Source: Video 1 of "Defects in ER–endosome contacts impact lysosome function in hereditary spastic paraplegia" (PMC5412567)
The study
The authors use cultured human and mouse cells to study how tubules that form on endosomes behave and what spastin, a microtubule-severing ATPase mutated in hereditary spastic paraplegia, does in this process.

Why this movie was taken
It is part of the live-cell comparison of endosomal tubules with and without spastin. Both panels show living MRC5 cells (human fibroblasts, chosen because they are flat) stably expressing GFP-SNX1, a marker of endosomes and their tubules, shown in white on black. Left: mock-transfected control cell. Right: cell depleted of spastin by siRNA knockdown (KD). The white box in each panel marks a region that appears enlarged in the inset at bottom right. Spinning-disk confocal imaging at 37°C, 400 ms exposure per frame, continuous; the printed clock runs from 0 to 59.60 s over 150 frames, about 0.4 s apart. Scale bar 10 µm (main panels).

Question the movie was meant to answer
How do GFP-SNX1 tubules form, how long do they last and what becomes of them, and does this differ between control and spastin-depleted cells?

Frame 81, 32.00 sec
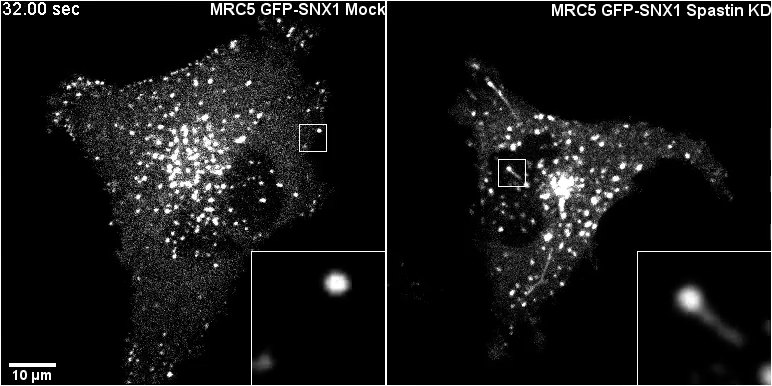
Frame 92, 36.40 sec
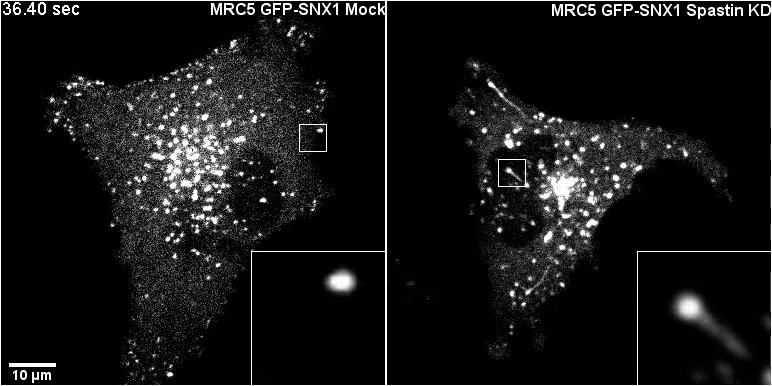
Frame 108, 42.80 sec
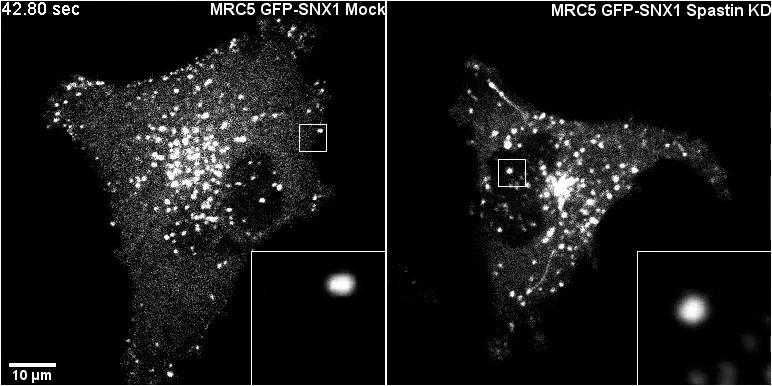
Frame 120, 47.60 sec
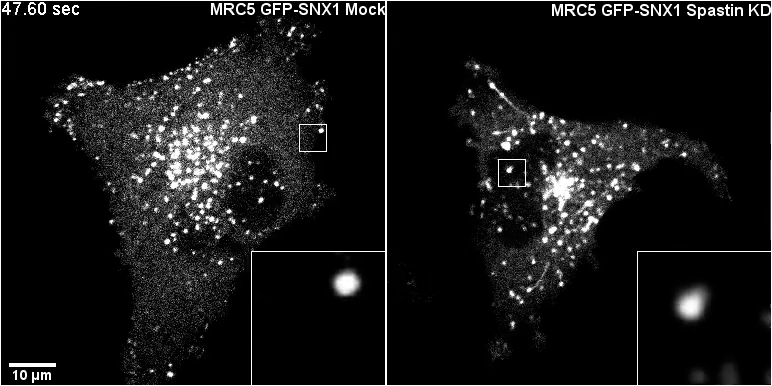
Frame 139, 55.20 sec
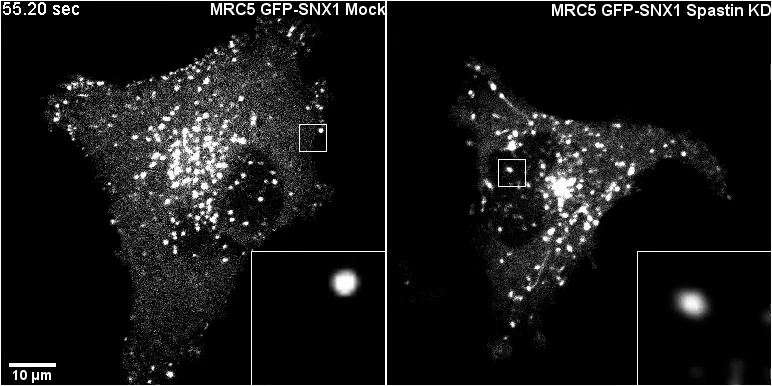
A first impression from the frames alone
A long SNX1 tubule repeatedly recoils by about a third and regrows along the same course. Seen: the lower tubule loses its inner third within about 1 s at 33.2-34.4 s, regrows to at least 10 µm from about 39 s, loses it again at 44.0-44.4 s, then regrows at about 1 µm/s by 51 s. It always follows the same path, and the outer part is never removed. Established: membrane tubes pulled by motors on one track can stall, slip and be pulled again. Inference: the persistent tubule may be a tug-of-war in which tip attachment fails more easily than the base is cut. A steady-growth model with only delayed fission does not predict these cycles. Tubule length would then be set by motor detachment as well as by scission.

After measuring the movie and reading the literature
Endosome tubules can snap back and regrow repeatedly
In one spastin-depleted cell and one cell lacking its partner IST1, the free end of one endosome tubule snapped back by about one to three micrometres within a second and then grew out again slowly along the same line, several times in a minute.

What could not be tested comes first. No track, motor or ER is labelled in these two-panel movies, and neither mock cell holds a tubule as long or lasting as those in question. The cause of the recoil, and whether it depends on spastin or IST1, therefore stay open.

The event itself is real. In the one spastin-depleted cell, the lower tubule loses its inner end within one or two frames at 40/41, 86/87 and 110/111, and refills along the same path. Signal in the lost stretch drops from 42-63 grey levels to near background while the rest of the shaft does not dim. The retreat is about 1.5-3 µm of 9-10 µm. Regrowth runs at about 0.1-0.4 µm/s, slower than the 1 µm/s first stated.

The first reader's explanation, a tip that slips, is not settled by this tubule. In 3 of 3 events an SNX1 spot stays across the gap, so a cut near the tip or release from another endosome fits about as well. Only 1 of 3 events shows the shaft brightening expected if material is drawn back. The other long tubule in the same cell shows no clean sawtooth.

One tubule in the IST1-depleted cell of Video 4 is more telling. It recoils six times and regrows five, at 0.28-0.46 µm/s. At five events the vacated stretch held 2.5-4.3 units of signal, yet the total around the endosome changed by between -1.2 and +1.5, with errors near 1; the sixth, at frame 82, was uninformative. Fragments leaving a neighbouring tubule give tracks up to 718 on the same measure, whereas this tubule gives at most 272 after frames 74, 82, 94 and 106. Frames 34 and 57 are confounded by other vesicles. Recoil without fission is thus the best reading there, for this one tubule. Video 2 shows a single shortening and no cycle.

The paper gives each tubule one fate, with collapse 'likely representing failure of fission'. Collapse rises in spastin knockdown but not in IST1 knockdown (Fig. S2B) or significantly in mutant fibroblasts (Fig. S1E). That argues against recoil being peculiar to cells with poor fission. Cycles on one tubule are not described in the passages, legends and figures I read. Retraction and extension under opposed motor forces is known for lysosomal tubules and pulled tubes are well studied. What is left as new is narrow: repeated recoil and regrowth of two SNX1 tubules, in one of which little material is lost.

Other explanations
1) Distal scission with stump recoil. For Video 1: a spot remains across the gap in 3 of 3 events, and 'break not at base' rises in spastin KD and IST1 KD. Against: an SNX1 spot is already there in frames 1-9 before the tubule arrives, the tubule regrows to it, and spot signal shows no consistent step (1497 to 1849 around 86/87, 2802 to 2937 around 110/111). About 40% in Video 1; <15% in Video 4 given the mass and fragment tests. 2) Docking and undocking with a separate endosome at the inner end: fits the pre-existing spot; one channel cannot separate it from tip detachment. About 15% in Video 1. 3) Inner part leaves focus: both sides of the gap stay sharp and the sawtooth recurs; <5%. 4) Passing vesicles mimic regrowth: one does pass at frames 92-97, but refilling is a thin continuous line; <5%. 5) The track itself shortens: not testable, not excluded.

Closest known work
Nearest: PMC5412567 (source, opened in passages): same cells and marker; collapse and distal break as single endpoints. New here: several recoils and regrowths on one tubule, and near-conserved signal in one IST1-KD tubule. PMC11188082 (opened in passages): lysosomal tubules extend and retract through opposed motor adaptors; same idea of balanced force, different organelle, retraction ascribed to dynein rather than release. PMC5576516 (opened in passages): motor-pulled BAR-coated tubes can be cut by friction; quoted pulling speeds of tens to hundreds of nm/s in vitro and near 1 µm/s in vivo cover the regrowth here; outcome there is scission. PMC2714578 (opened in passages): SNX5/SNX6 bind p150Glued, a candidate link to dynein. PMC7156633 (opened in passages): kinesin-1 and early-endosome tubule scission; no cycles in returned passages. Abstract only: PMC4021352 (motor tension and fission), PMC9303997 (CHMP1B/IST1 scission). No repeated recoil of one SNX1 tubule was seen in these, but searches covered open-access titles and abstracts only.

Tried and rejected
A detector of vanishing lines gave 287 hits in mock and 150 in KD of Video 1: moving endosomes dominate; if taken at face value it runs against a KD effect, so no comparison is claimed. A search for persistent lines >=3 µm recovers both long KD tubules of Video 1 (12.3 and 14.2 µm, whole movie) and tubule B of Video 4, but also endosome chains and panel edges; total hits in Video 1 hardly differ (mock 23, KD 25, edges included), Video 4 mock 19, IST1 KD 54. A threshold tip tracker failed on Video 1 by jumping over the spot; replaced by a bounded step fit. The upper tubule of the same KD cell shows no clean sawtooth and fragments late: a negative within the same cell. Video 4 tubule A sheds fragments at ~12 and ~104, used as positive control for fission. The first Video 4 mass comparison (within ~3% of a total dominated by the endosome) was too weak and was replaced by a check. The Video 2 kymograph was too saturated and oblique to measure.

